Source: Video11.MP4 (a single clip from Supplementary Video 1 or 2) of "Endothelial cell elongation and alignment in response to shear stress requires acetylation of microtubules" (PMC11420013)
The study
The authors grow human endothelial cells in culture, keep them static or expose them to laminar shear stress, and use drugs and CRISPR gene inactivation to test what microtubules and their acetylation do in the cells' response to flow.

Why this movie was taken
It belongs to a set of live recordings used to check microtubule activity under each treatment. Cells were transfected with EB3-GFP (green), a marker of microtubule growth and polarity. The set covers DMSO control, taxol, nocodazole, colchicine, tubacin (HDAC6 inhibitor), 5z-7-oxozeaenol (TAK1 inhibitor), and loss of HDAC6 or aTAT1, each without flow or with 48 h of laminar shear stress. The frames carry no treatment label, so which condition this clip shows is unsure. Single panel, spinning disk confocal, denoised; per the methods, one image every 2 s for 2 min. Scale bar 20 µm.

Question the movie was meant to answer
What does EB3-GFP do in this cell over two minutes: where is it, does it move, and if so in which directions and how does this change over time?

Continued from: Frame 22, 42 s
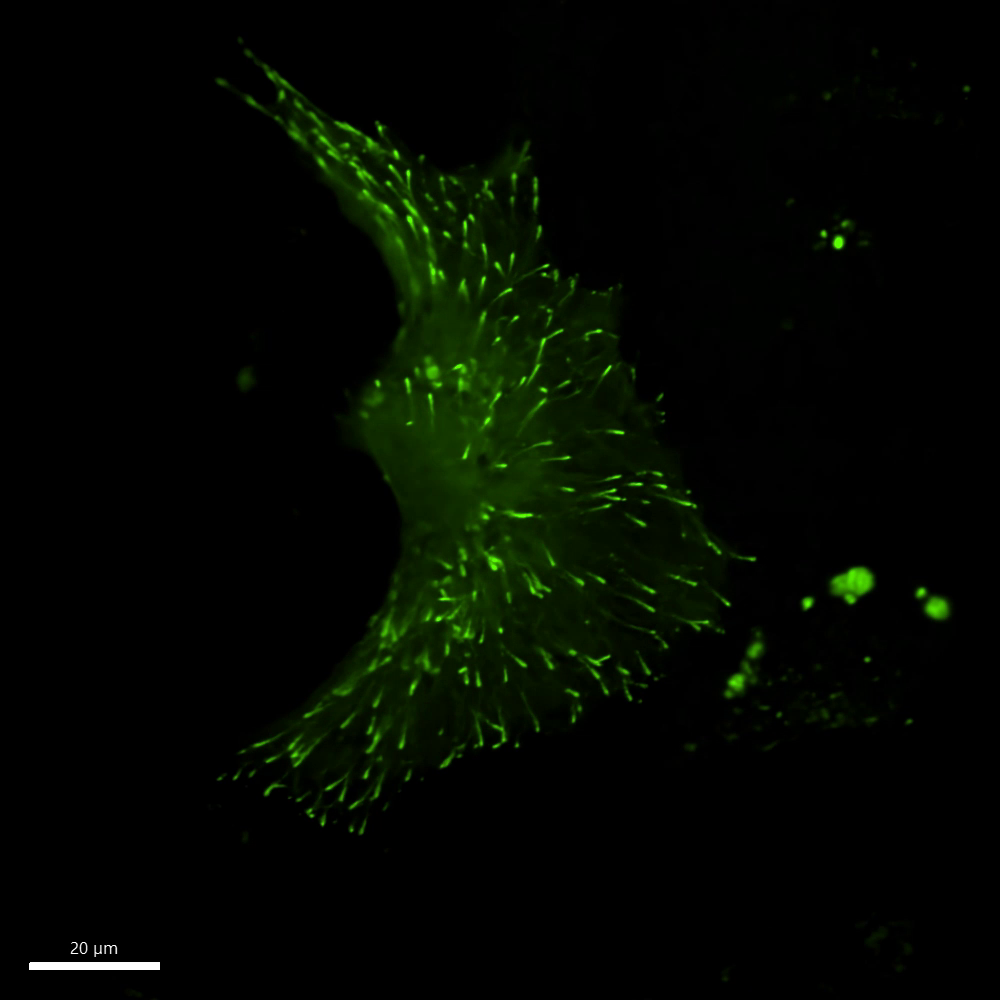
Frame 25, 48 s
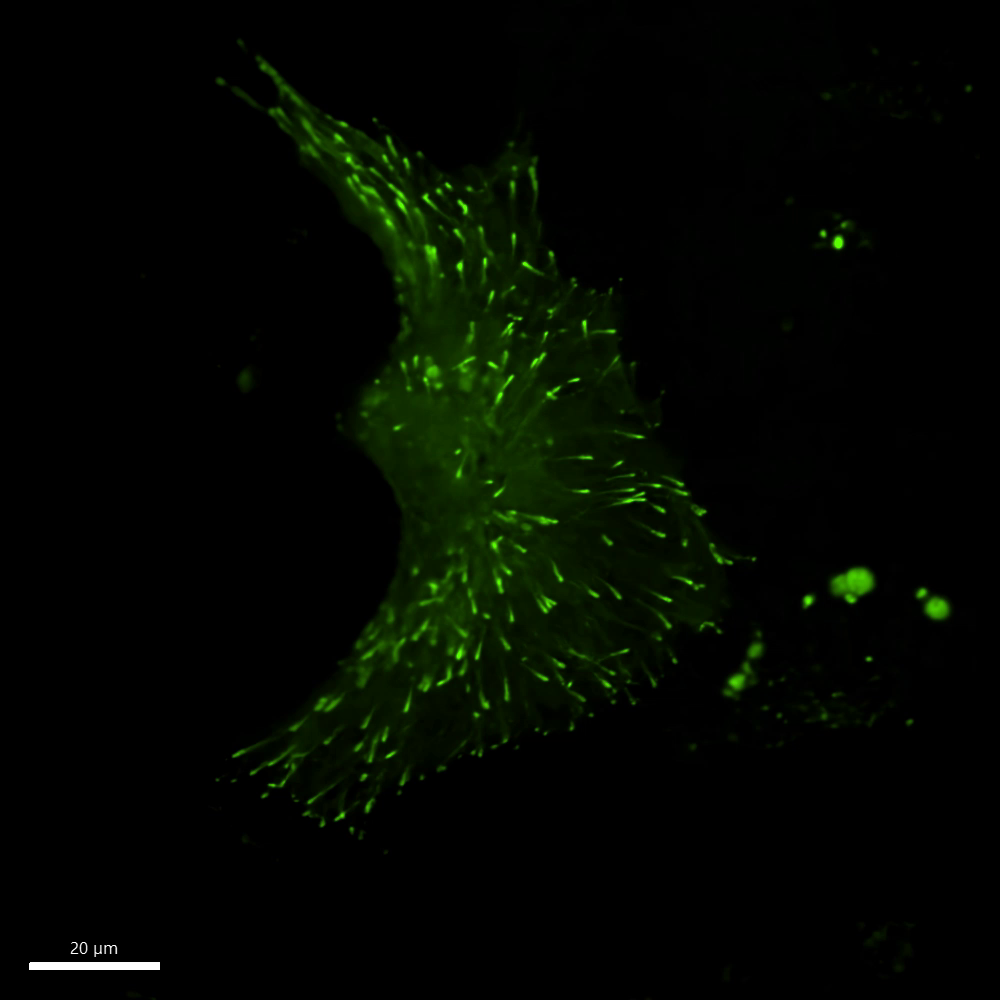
The microtubule array keeps growing outward, typically at 0.4–0.5 µm/s: the faster ends on the convex side advance roughly 3–4 µm in 6 s. The cluster near the focus at 42 s loosens into separate short comets, several heading toward the lower margin, so the center probably supplies growing ends in repeated local groups, by nucleation or rescue, unless the comets were crowded there by chance.

Over the nuclear region, the two parallel ends reach the far nuclear margin beside the stationary bright body. A third end instead creeps toward the concave edge, about 2 µm at 0.3 µm/s. The corridor is thus not the only route, and this slower speed may reflect local resistance or hidden vertical growth. The inward-growing end seen at 42 s advances another 2.5–3 µm along the nuclear margin, confirming sustained growth against the main polarity.

At the lower convex corner, EB3 on one end holds nearly still for about 4 s, fades and then disappears, fitting a pause followed by cap loss. A cell-wide slowdown is still absent.

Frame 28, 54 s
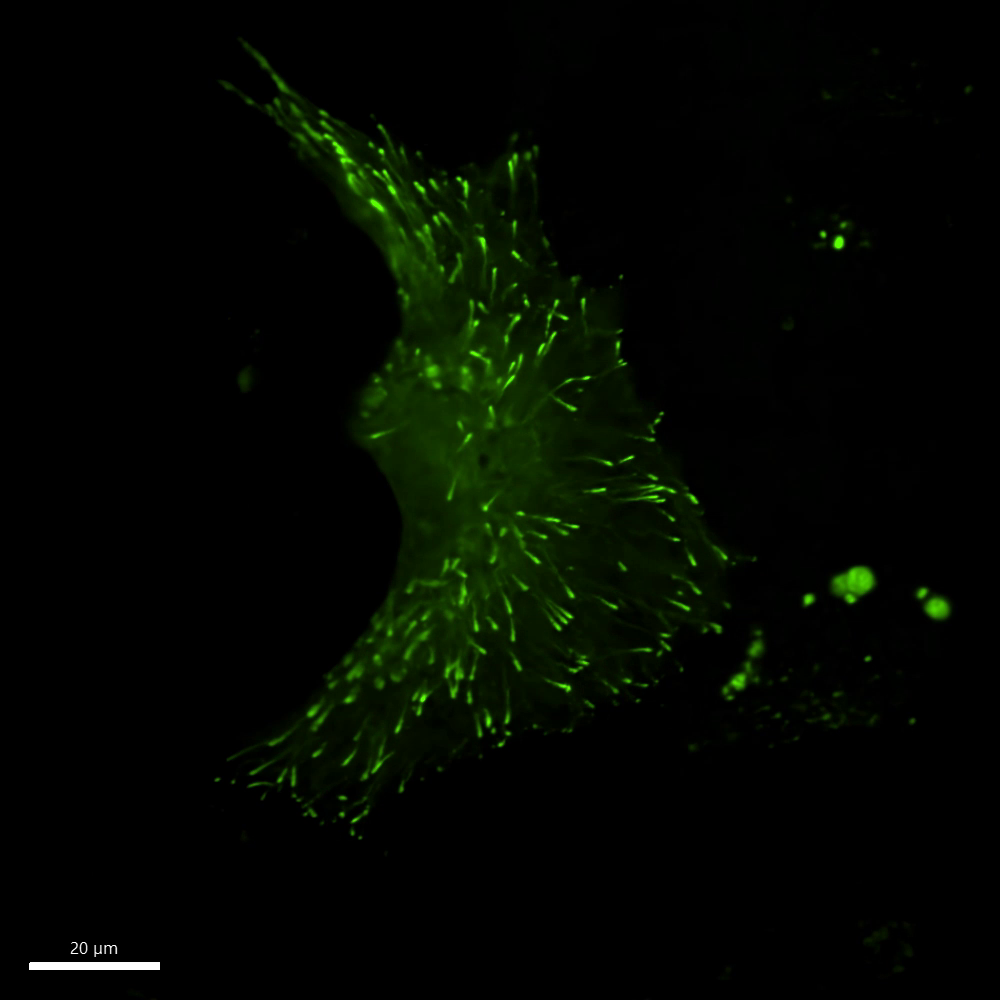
The microtubule array is still extending, typically at 0.4–0.5 µm/s, and its growing ends spread apart as they leave the center. On the convex side, three side-by-side ends advance about 3.5 µm together, as if nucleated or rescued at nearly the same time. Two ends that overlapped at an angle now separate, supporting crossing without mutual arrest.

The end creeping over the nuclear region now covers nearly 4 µm toward the concave edge, and its comet lengthens. Its earlier slowness was therefore more likely hidden vertical growth or a brief hindrance than lasting resistance.

Along the nuclear margin, the inward-growing end gains another 4 µm, and a second advances about 2.5–3 µm toward the focus. Reverse growth is thus a recurring minority pattern, probably from bent or non-centrosomal microtubules.

At the periphery, EB3 extends to the tip of the longer upper-arm prong, while an end reaching a small convex corner slows sharply, consistent with contact-dependent stalling.

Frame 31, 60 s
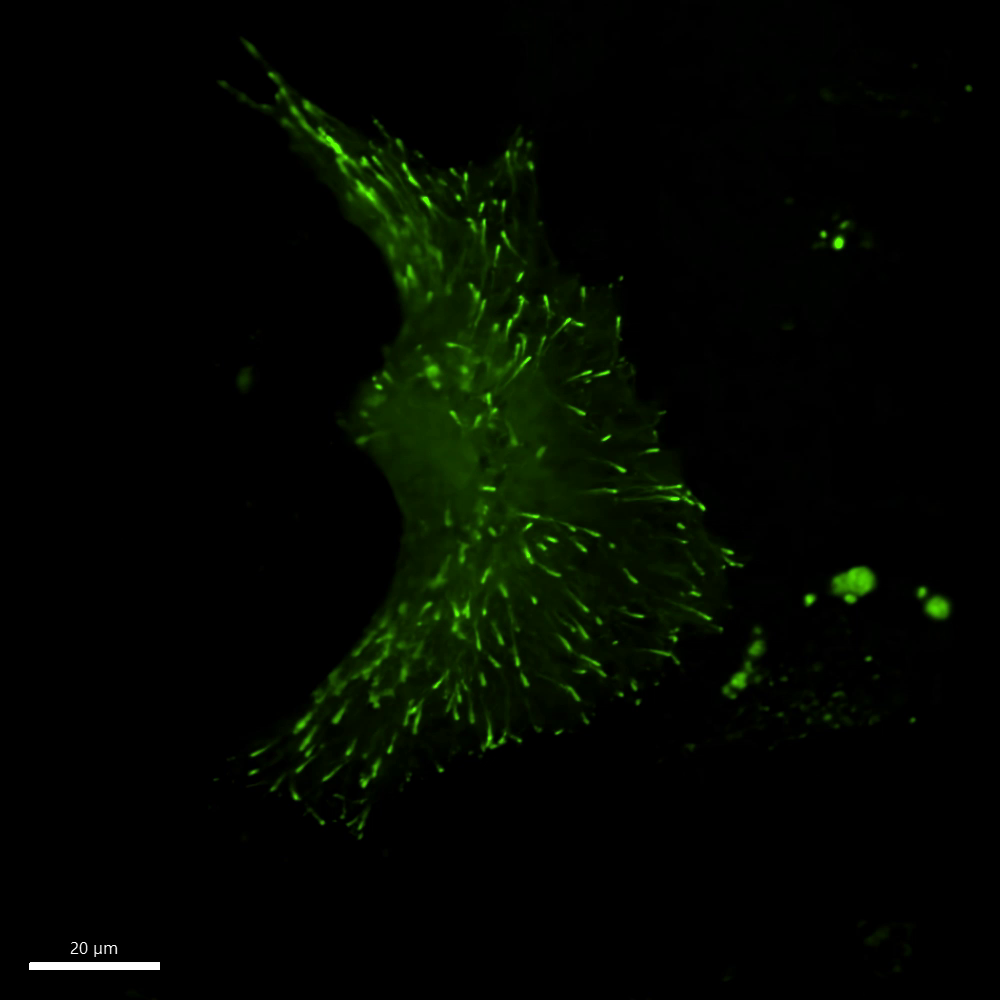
The microtubules keep growing outward, and several ends now show what the cell margin does to them. In the near-parallel group, ends advance about 3.5 µm in 6 s (0.5–0.6 µm/s), and some converge at the convex edge. Just above them, an end covers about 3 µm in 4 s, then barely moves near the edge. Such a sudden local stop fits contact-dependent stalling better than a gradual cell-wide slowdown. Two neighbours farther inside advance only about 2 µm or less, so growth also varies away from the edge.

The end creeping over the nuclear region reaches the concave margin, where its comet shortens and dims, probably as its EB3-binding cap is lost.

On the nuclear margin, a faint spot becomes a short comet within about 2 s, and short comets reappear beside the focus. Both fit continuing nucleation or rescue. The first inward-growing end gains another 4 µm but dims, so it is losing EB3 or leaving focus.

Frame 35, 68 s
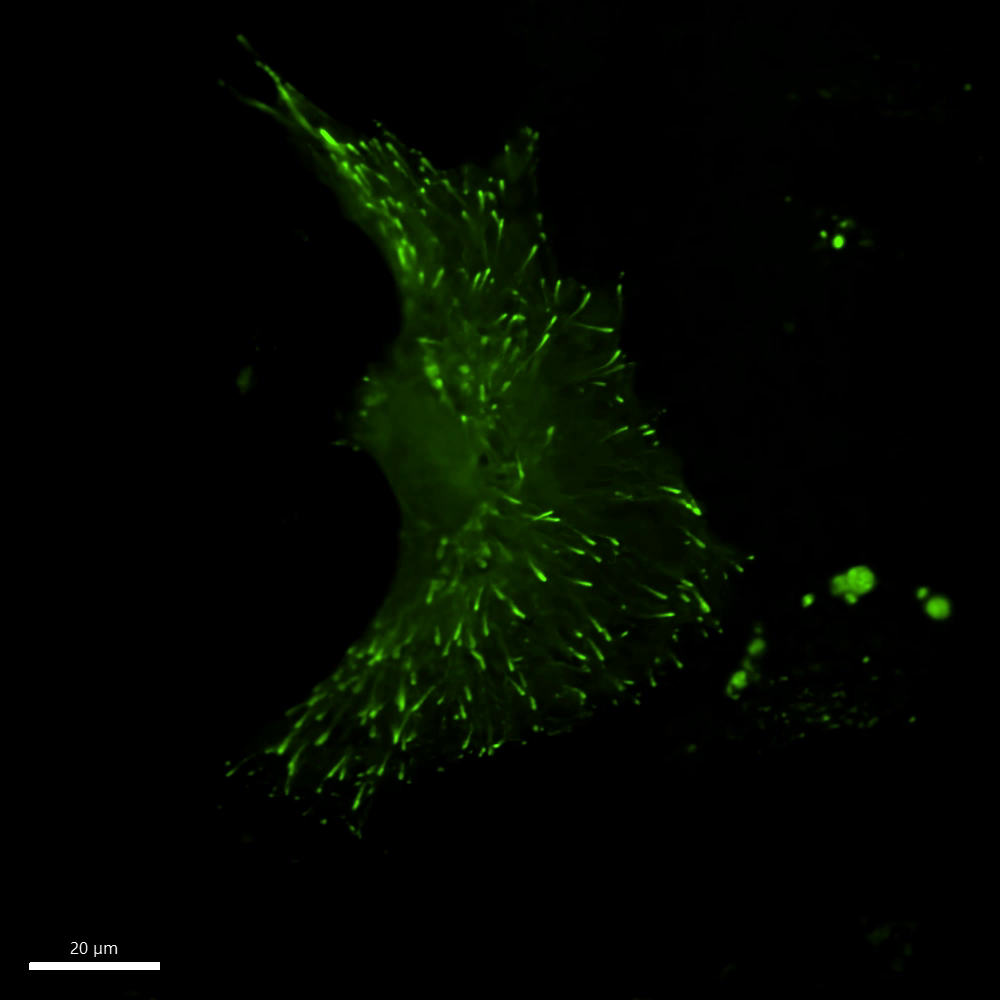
The microtubule array keeps growing outward at about 0.4–0.6 µm/s, while EB3 turnover at the margin continues. Two ends that overlapped at an angle on the upper convex side diverge: one heads almost straight for the edge, gaining about 5 µm in 8 s, the other toward the neighbouring corner at a similar rate. Each keeps its course, further evidence that crossing does not arrest growth.

Another end runs about 5 µm along the convex edge and then slows at that corner, so growth along the margin can continue until the edge changes direction. At the projection below the upper arm, a crowded group of comets thins to a few spots. EB3 also dims further at the concave margin, where the creeping end had arrived. Both fit cap loss by pausing or catastrophe after contact.

Over the nuclear region, an end grows about 5 µm outward and merges with the stationary bright body. On the convex side of the nuclear margin, another grows about 5 µm the other way, back toward the level of the focus, so reverse growth persists. Near the focus, short comets still emerge, and growing ends still fill the array behind the thinning edge sites.

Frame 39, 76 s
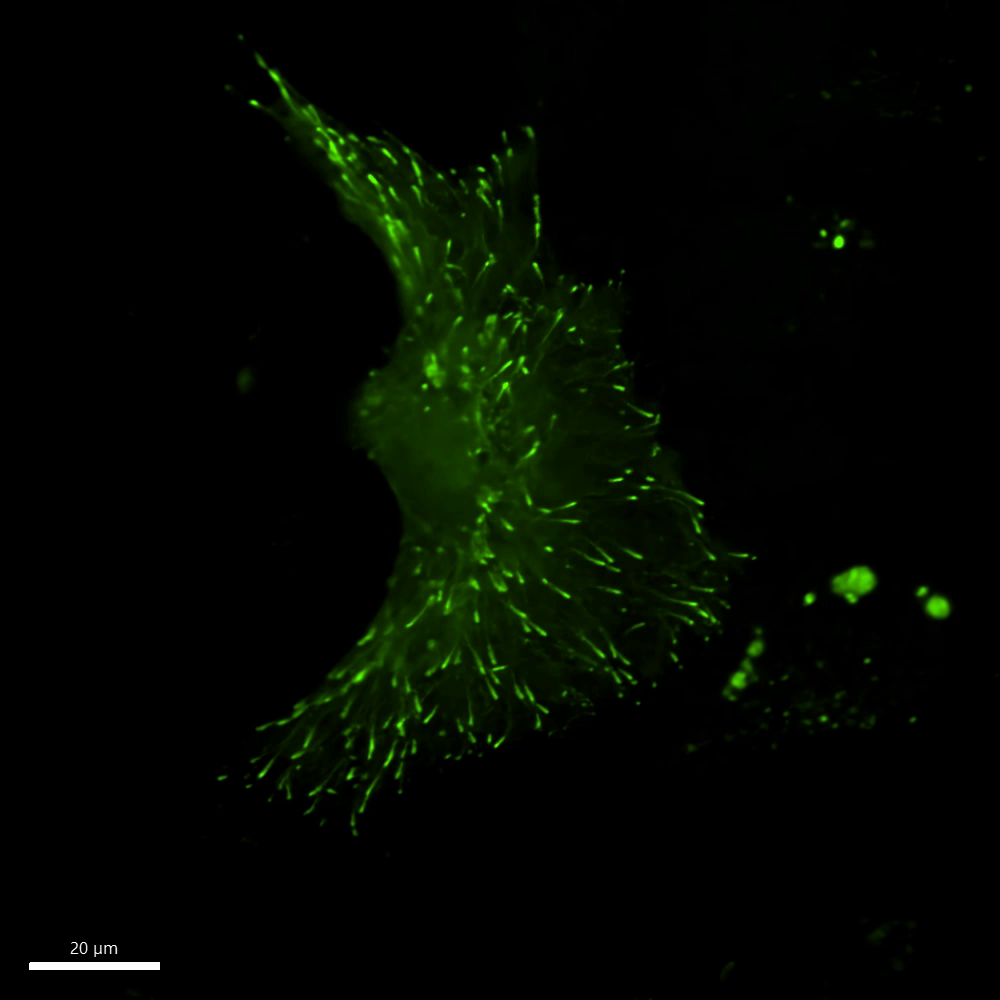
The array keeps growing outward, typically at 0.4–0.5 µm/s, and its center gathers another local group of growing ends. Around the focus, diffuse EB3 signal at 68 s gives way to a bright column of short comets along the nuclear margin by 74–76 s, fitting new nucleation or rescue, or crowding of ends. Higher along that margin, a faint spot becomes an elongated comet growing toward the upper convex side, so not every start is at the focus. Nearby, the reverse-growing end adds another 4 µm toward the level of the focus, continuing the minority pattern.

At the upper convex margin, one end reaches the edge, holds for a few seconds and then loses its EB3. Long comets at the neighbouring corner shrink to spots, again fitting stalling and cap loss. The projection below the upper arm, depleted earlier, is refilling: several ends line up along its edge, perhaps guided by existing microtubules or the margin itself.

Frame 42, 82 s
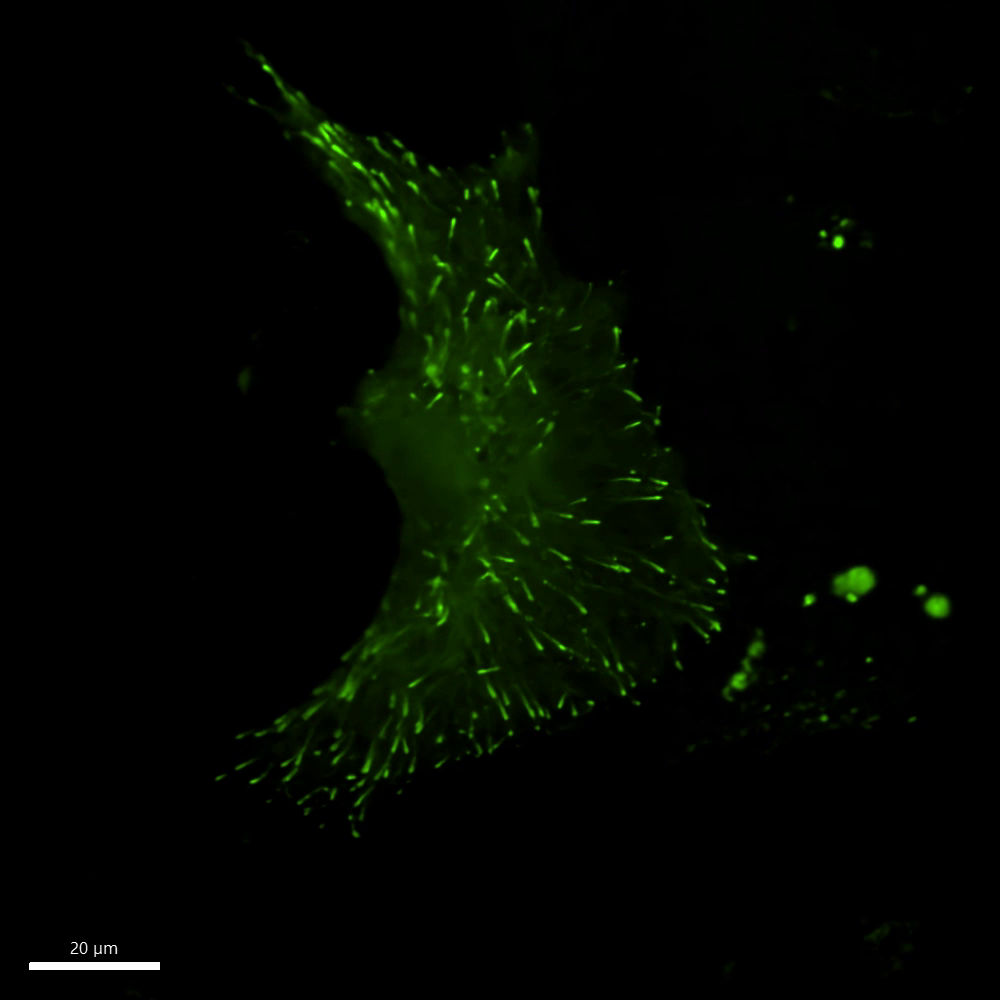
The array keeps growing outward, typically at 0.4–0.5 µm/s, and the cluster seen beside the focus at 76 s now disperses. Its bright column breaks up into separate short comets within a few seconds, as expected if ends that started close together grow apart. From 78 s, a second group of short comets gathers between the focus and the base of the lower arm, fitting either ends passing through or local rescue.

Farther out, side-by-side ends in the near-parallel group advance about 3–3.5 µm together. One comet in the lower array lies crosswise to its neighbours and shifts only about 1.5 µm, so that microtubule is probably bent or hindered.

At the projection below the upper arm, EB3 at the tip falls to about half its earlier brightness but a dim spot remains, while other ends still line its edge, so arrivals there are intermittent. EB3 also dims sharply at the shorter arm prong, yet persists at the sharp corner farther down: each site seems to turn over independently.

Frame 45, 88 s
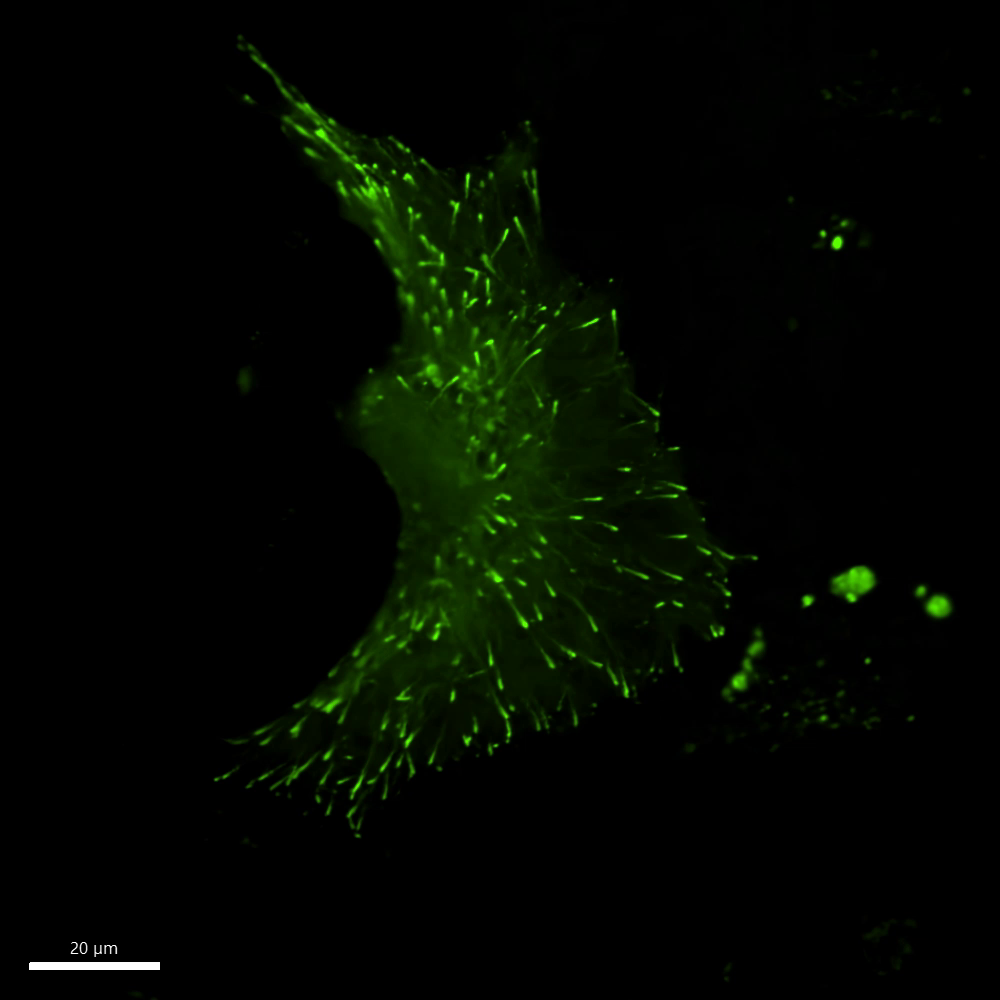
The microtubule array keeps growing outward, typically at 0.4–0.5 µm/s, with faster ends near 0.6, while its center gathers another group of ends. Beside the focus, sparse EB3 at 82 s becomes a compact cluster by 84 s, then opens into a small fan of short comets directed toward the convex side. This again fits local nucleation or rescue, although ends crowding together by chance could look the same.

Near the stationary bright body, two ends separate by nearly 4 µm each: one grows across the nuclear region toward the concave side, the other toward the upper convex side. Farther out, an end advancing about 2 µm back toward the level of the focus passes another growing the opposite way, so opposing microtubules lie side by side there.

At the projection below the upper arm, two ends grow about 3 µm along the edge and begin refilling it. At the sharp convex corner, long comets shorten to bright spots, fitting stalling there without immediate cap loss.

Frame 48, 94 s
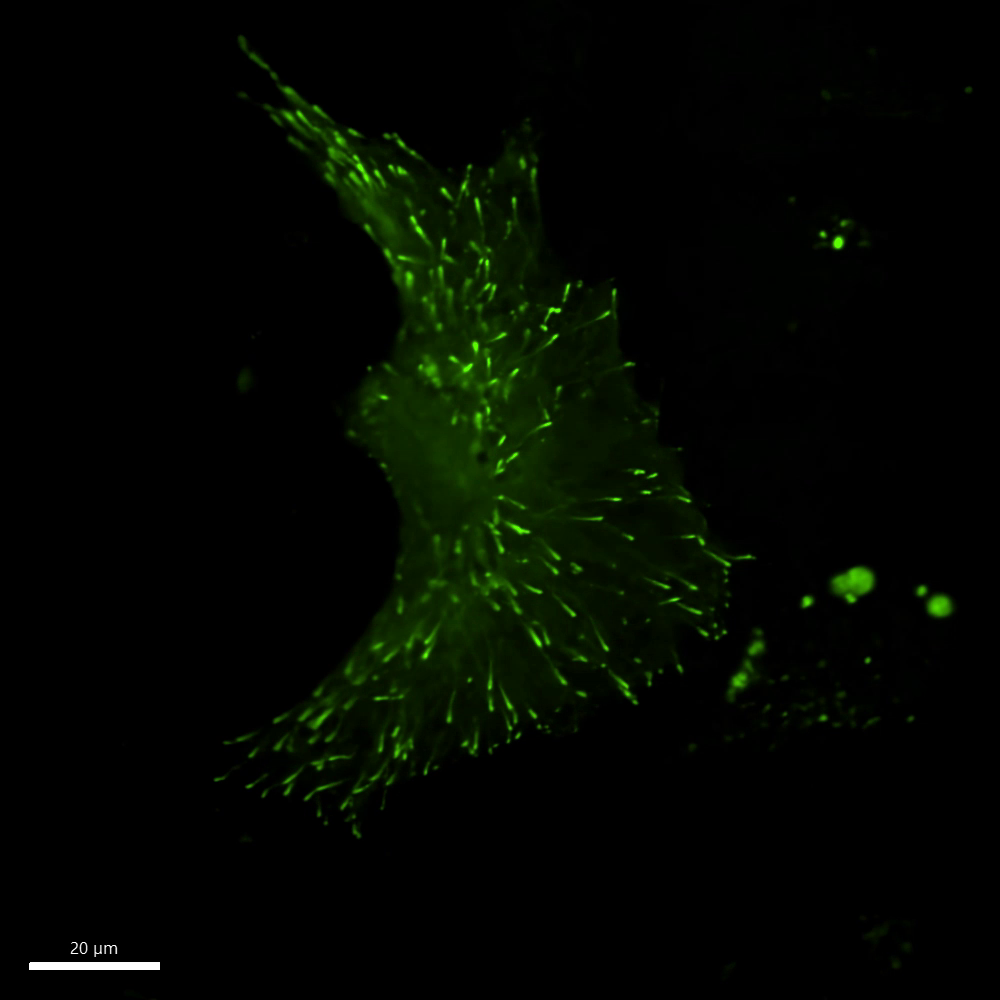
The microtubule array keeps growing outward, typically at 0.4–0.5 µm/s, and some neighbouring ends now travel as groups. The fan that opened beside the focus at 88 s spreads as its longer comets advance about 3–3.5 µm toward the convex side. In the upper arm, a dense cluster near the base moves outward toward the prongs, leaving a smoother, comet-poor stretch behind it. This fits a cohort of ends launched close together and guided by the arm, so supply there may arrive unevenly rather than continuously.

Next to the nuclear margin, a short comet lengthens and gains nearly 4 µm toward the upper convex side.

At the edge, fates stay local. Comets at one small convex corner dim to spots, fitting cap loss after arrival, while a new end reaches the margin just above it. At the upper convex corner, another end grows about 3 µm along the edge. EB3 persists at the sharp corner, probably because ends stall there or replace one another.

